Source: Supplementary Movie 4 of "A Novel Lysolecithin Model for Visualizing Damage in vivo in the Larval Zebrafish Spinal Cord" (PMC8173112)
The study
The authors inject lysolecithin, a compound used in mammals to induce demyelinating lesions, into a small region of the spinal cord of living 4-6 day-old zebrafish larvae, and use time-lapse imaging to examine glia, myelin, axons and immune cells.

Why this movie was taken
It is part of the description of professional phagocytes in this model. A 6 dpf Tg(sox10:mrfp);Tg(mpeg1:egfp) larva was injected with lysolecithin; no control is shown. Green is cytosolic eGFP in macrophages/microglia (mpeg1+); red is membrane RFP in the oligodendrocyte lineage (sox10+: progenitors and oligodendrocytes). Single panel, spinning disc confocal z-stacks; the matching figure is a lateral view, anterior left, dorsal up. Images were taken every 10 min. The caption gives 2 to 20 h post-injection, but 67 frames at 10 min cover only about 11 h, so the end time is uncertain. No clock, scale bar or injection-site mark is visible in the first and last frames.

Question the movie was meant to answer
After lysolecithin injection, how do the green phagocytes behave in and around the spinal cord, and how, if at all, do they interact with red sox10+ material?

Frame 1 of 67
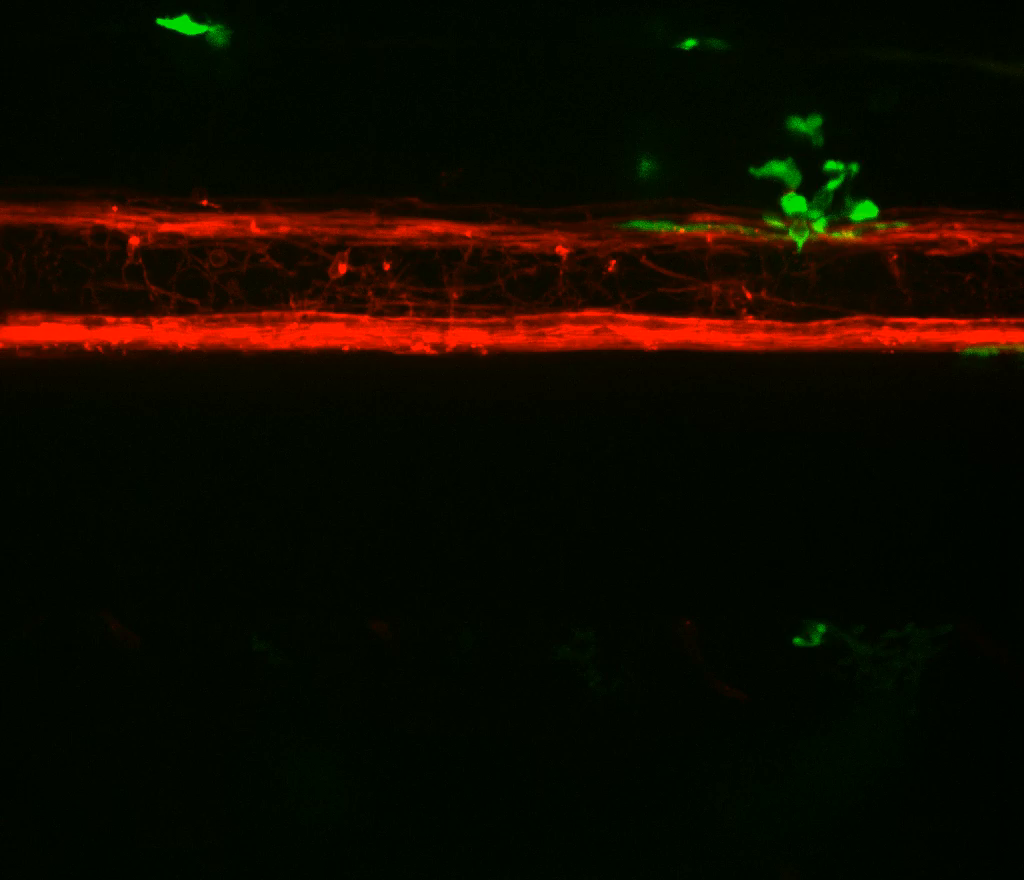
The larval spinal cord carries two longitudinal axon tracts, and oligodendrocytes wrap their axons in myelin to speed conduction. Membrane RFP marks this lineage: a thick, dense ventral tract and a thinner dorsal tract, with cell bodies and fine processes spanning the neuron-rich region between them. The unlabelled notochord lies beneath. mpeg1+ macrophages and microglia normally survey tissue and clear debris. Lysolecithin inserts into lipid membranes and disrupts them, so the movie asks how these phagocytes respond to the injury and whether they take up sox10+ material.

About 2 h after injection, if the caption's start time holds, phagocytes are already concentrated at one stretch of the dorsal cord. Rounded and lobed cells crowd just above and against the dorsal tract, one sends a pointed tip into the cord, and elongated mpeg1+ profiles lie along the tract itself. Only scattered cells appear elsewhere, so this is probably the injection site, where damage signals, including those from the needle wound, would draw cells in. The sox10+ tracts still run through the region, though dorsal membrane looks thinner and uneven beneath the cluster. The two markers overlap in places, but in a flattened stack that could be contact or superposition as easily as engulfment.

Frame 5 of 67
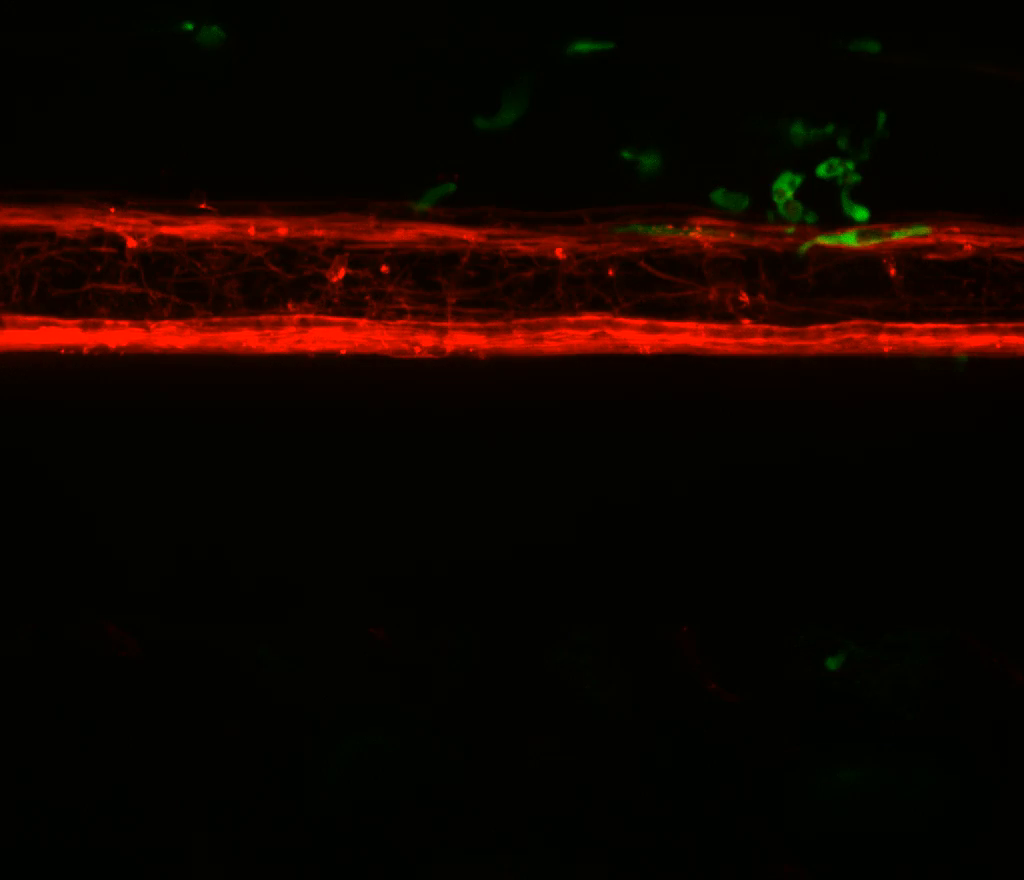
Phagocytes keep working at the same stretch of dorsal cord, and one just above it now probably holds a phagosome. The cell whose tip pointed into the cord carried a round GFP-poor compartment that overlay the dorsal tract, and just before this frame a broad, cup-shaped mpeg1+ body lay at the tract's lower edge. Now a similar compartment sits in a cell clear of the tract, so that cell may have pulled back. A long, slender cell also lies along the tract next to the spot; it could be part of the same cell spread along the axons or a neighbour that moved into view.

The compartment excludes cytosolic GFP, as vacuoles do, and is filled with diffuse sox10+ signal, weaker than the tract but well above the nearly empty tissue around it. Because it lies outside the tract, chance overlap with the tract is a poor explanation, so ingested oligodendrocyte-lineage membrane is likely. Two more phagocytes appear dorsally and anterior to the cluster, perhaps recruited; only the mpeg1 signal is displayed dimmer in this frame, so its brightness cannot be compared. The sox10+ tracts remain continuous, so there is no wholesale myelin loss yet.

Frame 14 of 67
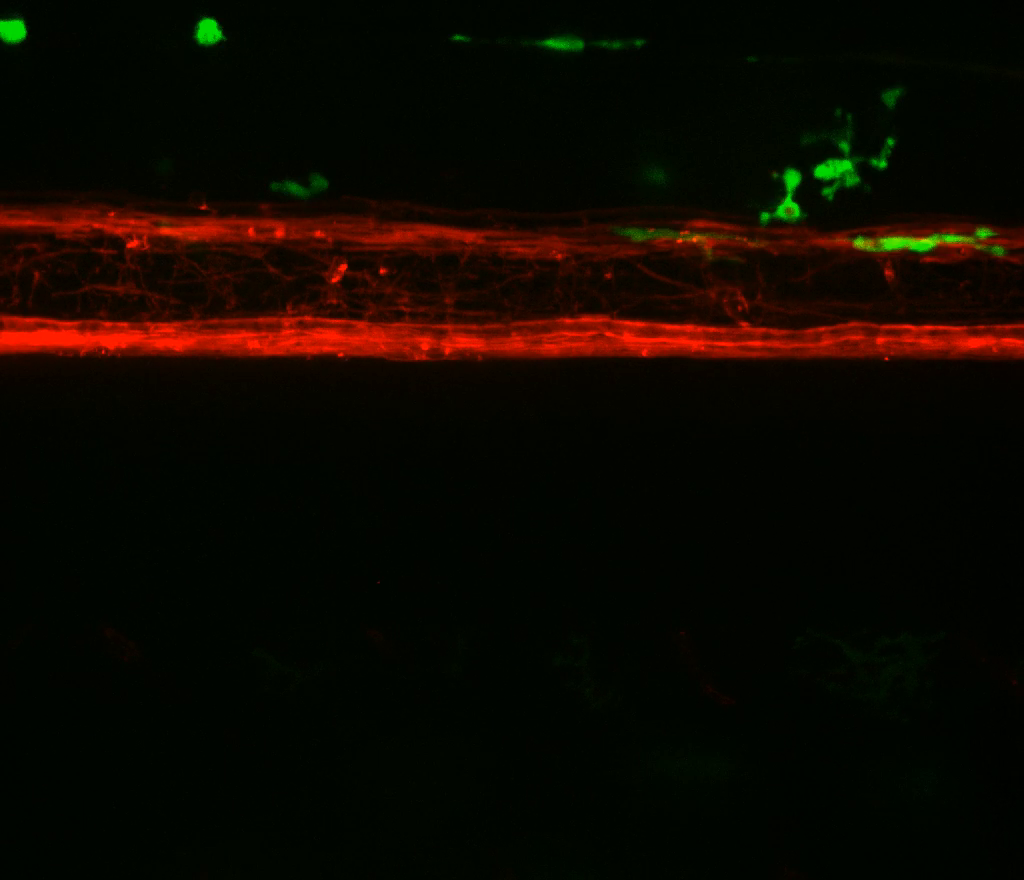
Phagocytes now work inside the dorsal tract as well as above it. Over about 90 minutes, the slender cell lying along the axons shortened to a small hooked tip, briefly sent a faint process into the cord, then re-extended as a longer, lumpy body farther along the tract. It probably crawls by extending and retracting between axons, though part of it leaving the imaged depth could also explain the short phase.

Farther anterior, the dimmer mpeg1+ profile shuttles along the tract, with one quick anterior excursion and return, and several bright sox10+ puncta travel with it. Ingested oligodendrocyte membrane is therefore more likely than chance overlap.

Above the cord, one phagocyte appears to be compacting its meal. The sox10+ signal in its round compartment has drawn in by about a quarter in width and become roughly twice as bright, even as the tract signal faded slightly. That is what a shrinking, maturing phagosome would do to its contents, though added material or a focus change could contribute. Its neighbour extends branched arms. The cluster has not grown, so my suggestion of ongoing recruitment weakens. Both tracts remain continuous, pointing to local cleanup.

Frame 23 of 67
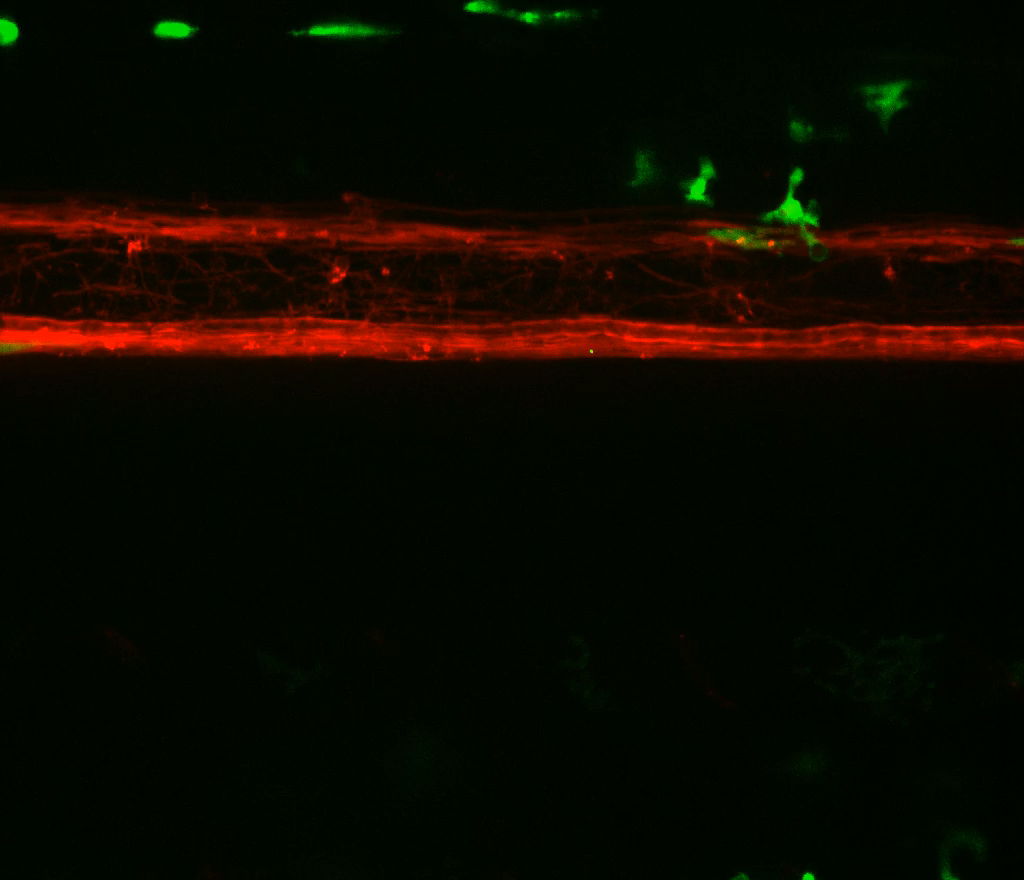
One phagocyte leaves the dorsal tract to patrol deeper cord, while another reaches in from above. The long cell among the dorsal axons first slid posteriorly, then angled its body down so that it spanned the dorsal tract and the middle of the cord. Ten minutes later a branched cell stood just above the ventral tract, very probably the same cell switching from squeezing along axons to probing. It then streamlined, carrying a round GFP-poor compartment, and left posteriorly. No sox10+ loss marks its path.

The phagocyte with the sox10+-filled compartment held its place for over an hour, then pushed an arm through the dorsal tract that now ends in a small ring. Spinal-cord microglia in other larvae extend bulbous processes tipped with phagocytic cups (PMC4553390), and this could be one, or a vacuole at the tip; no bright sox10+ signal fills it. The original compartment's green-free hole is obscured as the cell reshapes, but its compact sox10+ spot persists, so this material is not yet digested.

The anterior profile has shortened and shifted posteriorly with its bright sox10+ puncta still in it, strengthening the case for ingested membrane. Both tracts persist.

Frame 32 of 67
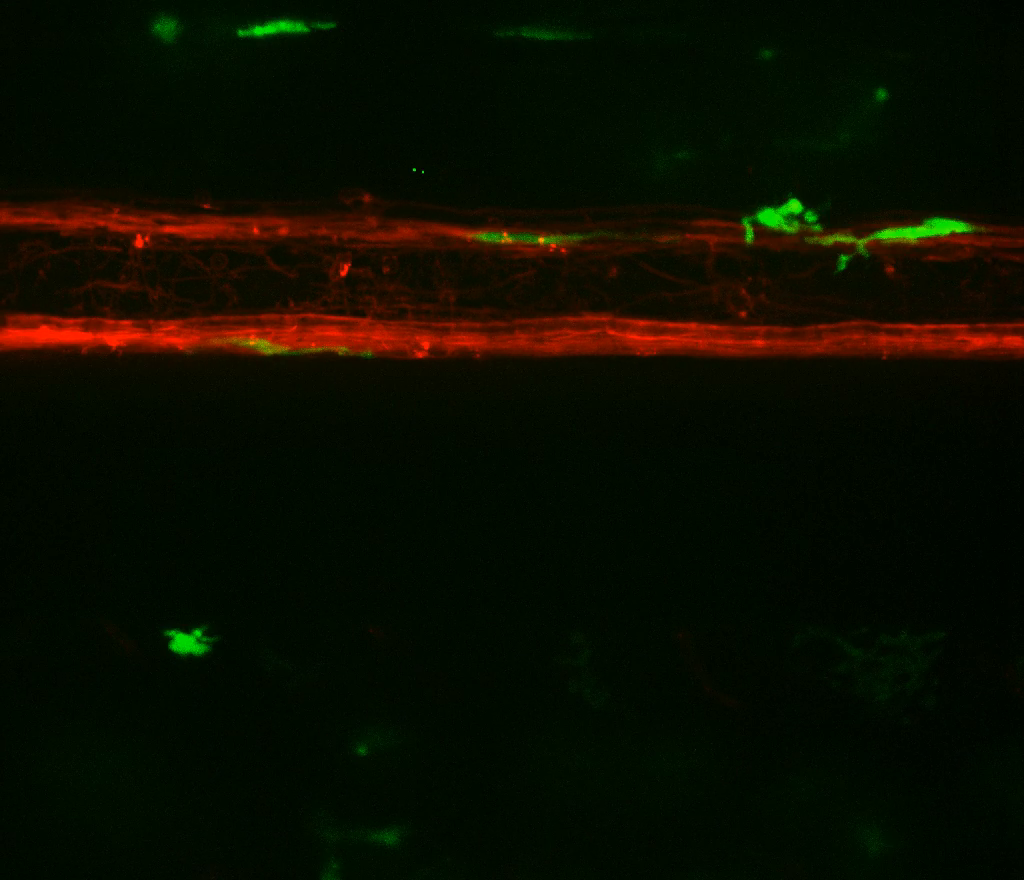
Phagocytes increasingly patrol the tracts, while the group above the cord thins. The dim dorsal cell reversed course and crawled anteriorly, mostly after the first 40 minutes. Its bright sox10+ puncta travelled with it while the surrounding membrane stayed put, further evidence that it carries ingested oligodendrocyte-lineage material. A process that briefly dipped from its posterior end into the cord is no longer visible, consistent with probing.

The cell with the ring-tipped arm first spread lobes into the dorsal tract, then withdrew within about 20-30 minutes and now sits on the dorsal surface with short processes. The ring has gone, its contents unresolved, but the cell still holds the compact sox10+ spot in its body. Another phagocyte entered along the dorsal tract from the posterior and now branches into the cord; it could be the patroller that left. A separate mpeg1+ profile advanced posteriorly along the ventral tract.

Several neighbours dorsally faded or disappeared, by migrating or leaving the imaged depth. Both tracts persist, so phagocyte passage is not visibly stripping them.

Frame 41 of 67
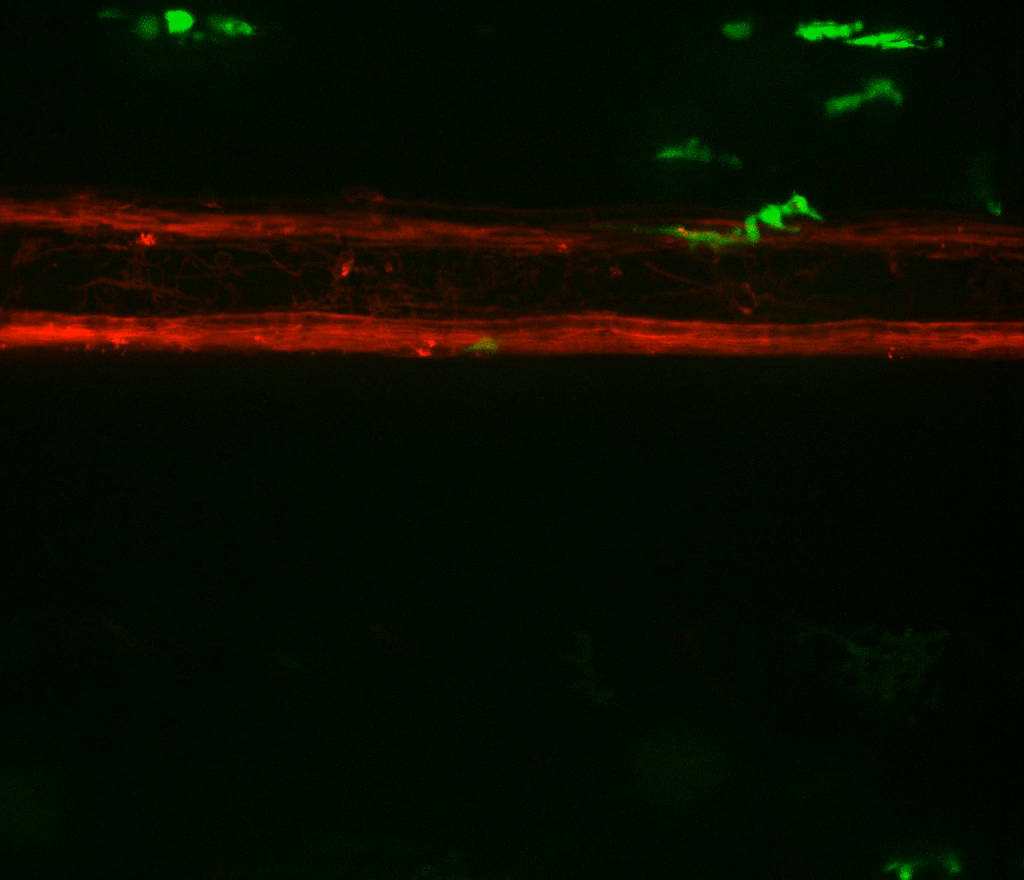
Phagocytes keep moving through the cord and carrying material, though not every cell they pass loses its membrane. The dim dorsal cell reversed again and crawled posteriorly along the axons, mainly after the first 30 minutes, until it abutted the phagocyte anchored on the dorsal surface. Bright sox10+ puncta still ride with it, strengthening the case for ingested membrane, while another spot beside its former position stayed put and so was probably never cargo.

The anchored cell barely moved, keeping one foot in the dorsal tract, and its compact sox10+ spot persists even as the tract signal fades, so its phagosome keeps undigested material. The bright patroller slid anteriorly to this cell, then left within about 20 minutes. A smaller branched cell stood on the dorsal tract farther posterior at that moment, perhaps the same one on its way out dorsally. Ventrally, another phagocyte passed fixed sox10+ puncta without carrying them off, then shrank, perhaps leaving the imaged depth.

Mobile phagocytes reappeared above the posterior cord, so the earlier thinning was turnover rather than steady dispersal. Both tracts remain continuous.

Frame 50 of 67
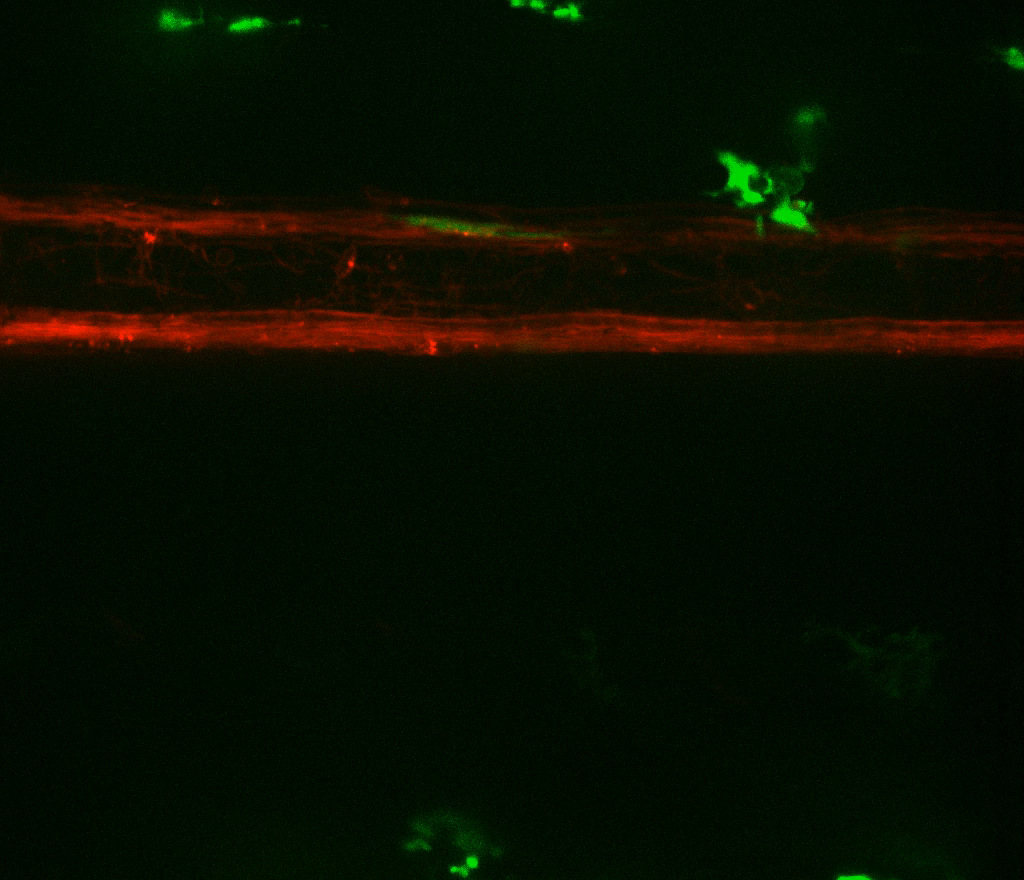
Phagocytes are now gathering around one anchored cell on the dorsal cord, while the dim cell goes back to running along the axons. That cell first pressed farther posteriorly, until its bright sox10+ puncta lay against the anchored cell's foot. It then reversed and ran anteriorly, fastest over about 20 minutes, before slowing. Small bright puncta stayed inside it throughout the run, so it kept at least some of its cargo, and I see no clear handover. A separate sox10+ spot in the tract stayed put as the cell passed, supporting the distinction between carried and fixed material.

The anchored cell compacted but kept its foot among the axons and the sox10+ spot in its body. A phagocyte from above reached an arm down to it and became vacuolated; a second, curved cell then closed in. They may be drawn by lingering debris or signals from the cell itself. The ventral phagocyte disappeared early, leaving its neighbouring puncta behind. Both tracts remain continuous.

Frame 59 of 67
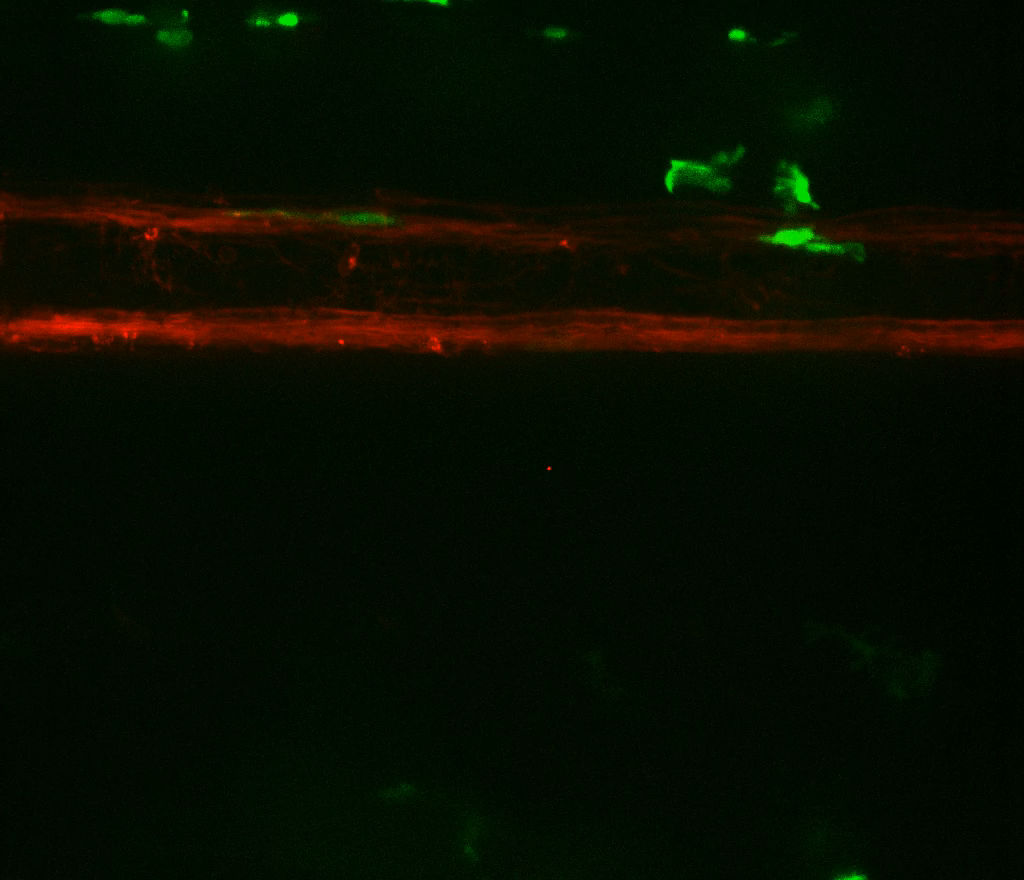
Phagocytes sample sox10+ material without necessarily removing it, and traffic along the dorsal tract becomes very brisk. A bright, elongated phagocyte appeared among the dorsal axons within 10 minutes, its entry uncaptured. In successive frames such a cell lay anterior to the anchored cell, posterior to it, beneath it, far posterior, then far anterior. The last shift spans more than three times the distance between the two tracts in 10 minutes, so these are probably at least two cells moving in and out of view, although one fast shuttler cannot be excluded. At the far anterior position one end lay over the fixed sox10+ punctum. It was gone from there 10 minutes later, yet the punctum remained, so the contact brought no visible uptake.

At the anchor site, phagocyte arms briefly surrounded a large round GFP-poor space that then collapsed. It could be a big vacuole or a gap between two cells. The anchored cell's sox10+ spot was lost from view soon after this stretch began, through digestion or concealment as the cell reshaped. Now a bright phagocyte lies within the tract while another sits separately above, so the anchored cell may have released its foot or traded places with a mobile one.

The dim cell drifted anteriorly with one brief reversal and now stretches thin, with small, weak sox10+ puncta still in it. Both tracts remain continuous.

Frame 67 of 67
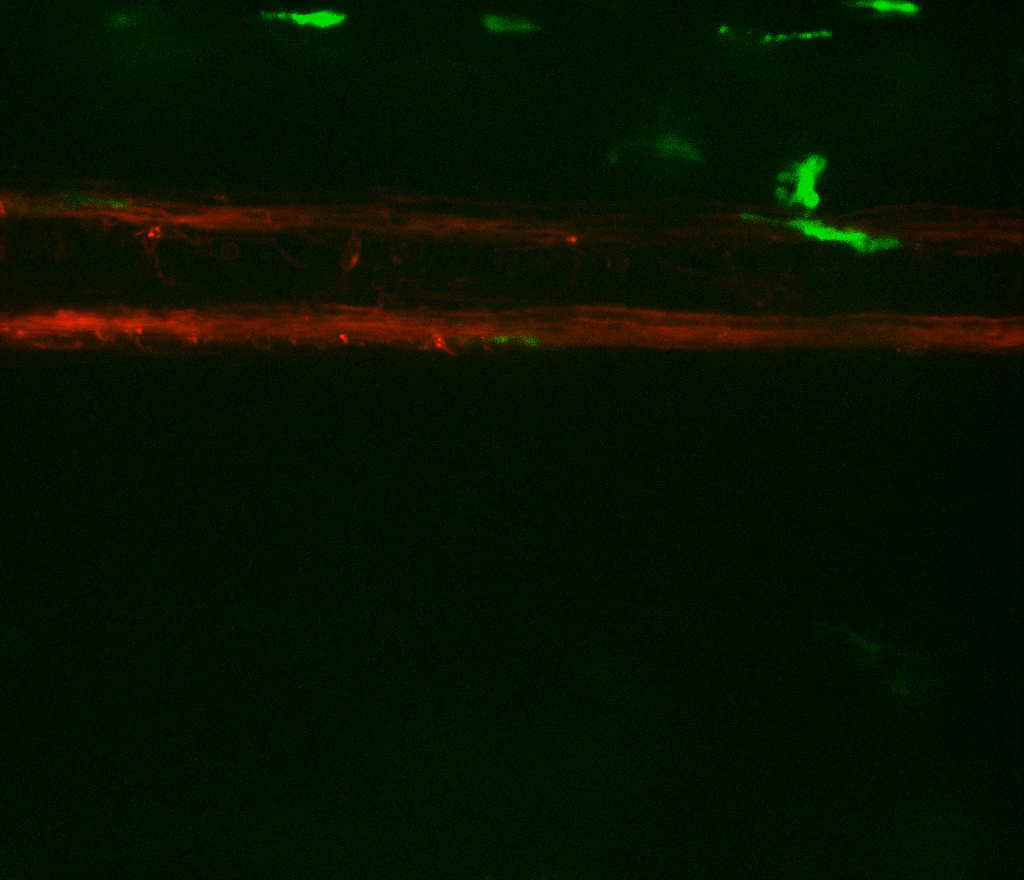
Phagocytes still occupy the injured stretch, but two now divide it, one on the dorsal surface and one among the axons. They stayed mostly distinct for 80 minutes, supporting two cells rather than one anchored cell with a foot. The inner cell first stretched posteriorly, then repeatedly shortened and re-extended, and now sends a thin anterior process along the tract, probably probing for debris. The surface cell kept reshaping and carried a small sox10+ spot that weakened, possibly a remnant of the anchored cell's phagosome. A neighbour briefly reached an arm to it, then withdrew, so contacts are transient.

The dim cell ran anteriorly for about 50 minutes with sox10+ puncta still inside it, then slowed and faded, perhaps leaving the imaged depth. A faint mpeg1+ profile emerged along the ventral tract beside fixed puncta that remain.

Both tracts persist. At the site their sox10+ signals have each fallen by about two-thirds since the start, a gradual, shared decline that suggests bleaching or focus loss more than selective dorsal stripping. Across the movie, phagocytes surveyed the cord and very probably took up some sox10+ debris, without visible wholesale stripping; lysolecithin's specific role cannot be judged without a control.

